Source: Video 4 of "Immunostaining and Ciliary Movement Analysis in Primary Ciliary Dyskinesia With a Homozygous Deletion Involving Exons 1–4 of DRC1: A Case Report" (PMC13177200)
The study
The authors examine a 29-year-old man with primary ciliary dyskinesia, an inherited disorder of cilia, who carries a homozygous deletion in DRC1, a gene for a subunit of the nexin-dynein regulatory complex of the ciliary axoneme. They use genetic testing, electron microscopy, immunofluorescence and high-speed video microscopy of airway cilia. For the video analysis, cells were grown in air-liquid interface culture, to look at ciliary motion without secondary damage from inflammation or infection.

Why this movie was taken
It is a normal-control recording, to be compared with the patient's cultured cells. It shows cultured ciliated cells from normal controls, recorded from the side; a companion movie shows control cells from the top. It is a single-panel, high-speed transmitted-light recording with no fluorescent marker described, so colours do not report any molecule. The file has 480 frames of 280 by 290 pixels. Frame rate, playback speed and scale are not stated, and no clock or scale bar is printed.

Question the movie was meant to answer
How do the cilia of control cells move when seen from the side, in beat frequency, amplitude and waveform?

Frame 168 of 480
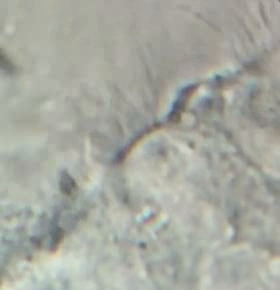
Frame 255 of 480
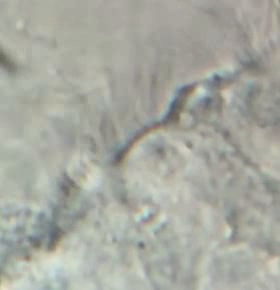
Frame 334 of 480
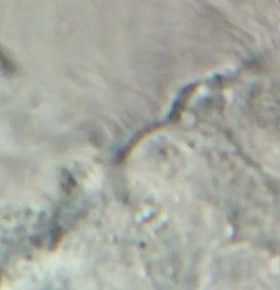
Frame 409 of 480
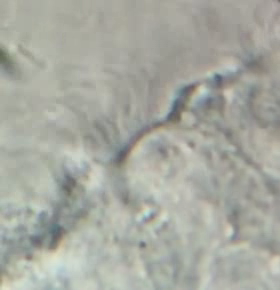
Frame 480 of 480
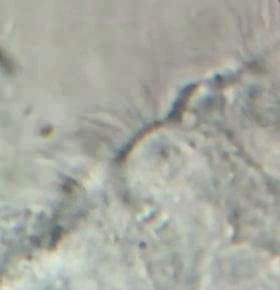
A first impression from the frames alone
The beat may speed up slightly in two episodes, each coinciding with a shift in the particle's return position. Seen: read by eye from the kymograph, the dark spot returns about every 13.9 to 14 frames for most of the movie. The returns look closer together, roughly 13.3 to 13.5 frames, from about 137 to 191 and again from about 414 to 454. In these same stretches the spot returns farther from the lower end of the border. It then relaxes back over many beats after the first episode. Inference: period and stroke end-point may be coupled, for example if mucus load falls, if dynein drive changes briefly, or if the material re-attaches at a new place. The first episode also overlaps the interval when the upper neighbour is out of step, so the dome's own frequency may have changed during the slip. The difference is about half a frame per beat, so it needs measuring.

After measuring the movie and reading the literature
Control cilia twice briefly beat faster
In one recording of normal airway cilia, one cell and the patch just below it twice beat about 3-4% faster for a few beats, and debris moving with them turned back a few pixels higher around the same times; the cause is not known.

No test here establishes why the beat changes, and no other movie could check repetition (0 of 3 usable). What is seen is narrower: in one control recording, one dome cell and the patch just below it speed up twice.

The first reader saw this in debris carried by the cilia. Returns average 13.93 frames before and between episodes, 13.47 in frames 137-191 and 13.69 in 414-454. The debris alone is marginal, p=0.06-0.09, and weak for the second episode. The stronger evidence is from cilia measured without debris. Crest, flank and lower regions, 3 of 3, fall from about 13.95-14.0 to 13.3-13.5 in both windows. The advance is concentrated at about 152-185 and 415-435. Flank and lower gain about 2.4 then 1.3 frames against quiet scatter of about 0.1. The gain is not wholly kept: between episodes the lead drifts back by 0.7-1.2 frames.

Lost frames would mimic this. Tissue away from these cilia has its own rhythm, which shows no matching step in 3 of 4 areas. Deliberate deletions did shift that clock. The fourth area, over the upper neighbour, jumped during episode 1 with a poor fit; a lost frame would have moved all four.

The link with return position is partly right. Debris turns about 3 pixels higher from frame 151, drifts back over several beats, and rises again from 428. The first beat of each reader window is not shifted, position outlasts the speed-up, and the correlation is not secure (p 0.06-0.13). The flank cilia do not end their stroke at a visibly different height. Changed stroke amplitude is therefore not shown, and changed load is not favoured.

Weak coupling to other beating patches is my leading but untested idea. Other rhythms are present, and the upper neighbour loses coherent amplitude near both episodes. However, its phase is poorly tracked, its first low precedes episode 1, episode 2 shows little phase change, and the correlation with tissue oscillation appears in plain background too. Intrinsic fluctuation, known in Chlamydomonas, is nearly as likely, although the intervals show no beat-to-beat correlation.

The paper gives only mean frequency, and none of its three image files plots timing. What remains new is a small example of known beat-period variability: two events, one cell, cause unknown. A longer recording with both cells in focus would separate coupling from noise.

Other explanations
1. Intrinsic fluctuation of beat drive (~35%): needs no trigger. Against: quiet scatter is small, adjacent regions change together, and particle intervals have no lag-1 correlation (0.02). Not excluded.
2. Falling load or debris moving to another hold point (~15%): for, end point shifts in 2 of 2 episodes. Against, flank cilia at end of stroke do not shift vertically by more than ~0.3 px while the debris pattern moves 2.0-2.5 px up, and correlation peaks with position about 2 beats later than period. Caution: debris also moves 1.4 px and flank tips 0.8 px sideways in the quiet 300-414 group, and the 150-220 group includes beats after the speed-up. Flank image change does not follow debris position (PC1 r=-0.3); the second spot follows moderately (r=0.47).
3. Lost or mistimed frames (<3%): checks.
4. Tissue jitter (~5%): x jitter grows at 160-205 and after 440; registration removes it from position, but tissue sway could accompany or drive the episodes.
5. Calcium or other signalling: not testable without a reporter.

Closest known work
Nearest: PMC7616081 (opened, passages). Chlamydomonas interbeat intervals fluctuate with long memory, and per-beat area and period covary. Same: natural beat-period variation linked to stroke geometry. Differs: alga, one cell's flagella, many beats.
PMC3973360 (opened, passages): Chlamydomonas slips, one flagellum ~30% faster with attenuated waveform for whole beats. Same: transient speed-up. Differs: far larger.
PMC4113993 (opened, passages): fluid-coupled Volvox flagella synchronise with slips. Same: unequal oscillators. Differs: both phases tracked clearly.
PMC9940908 (opened, passages): zebrafish nose, local coherence with differing frequencies. Differs: brief speed-ups not described in the passages read.
PMC5153504, PMC7312665 (not opened; search openings only): airway beat frequency changes with viscosity and ions.
Left as new: only that a small two-episode example is seen in one human airway cell recording.

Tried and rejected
Lost frames and repeated frames: rejected. Debris re-attachment as source of the period change: rejected. Single one-frame jumps: ramps of ~20-40 frames fit slightly better, not decisively. Body oscillation as driver: not specific. Period against neighbour phase: not measurable. First end-of-stroke comparison crashed, rerun; its whole-body shifts are meaningless because that residual has no stable pattern. The first draft said ten searches; the count is nine.

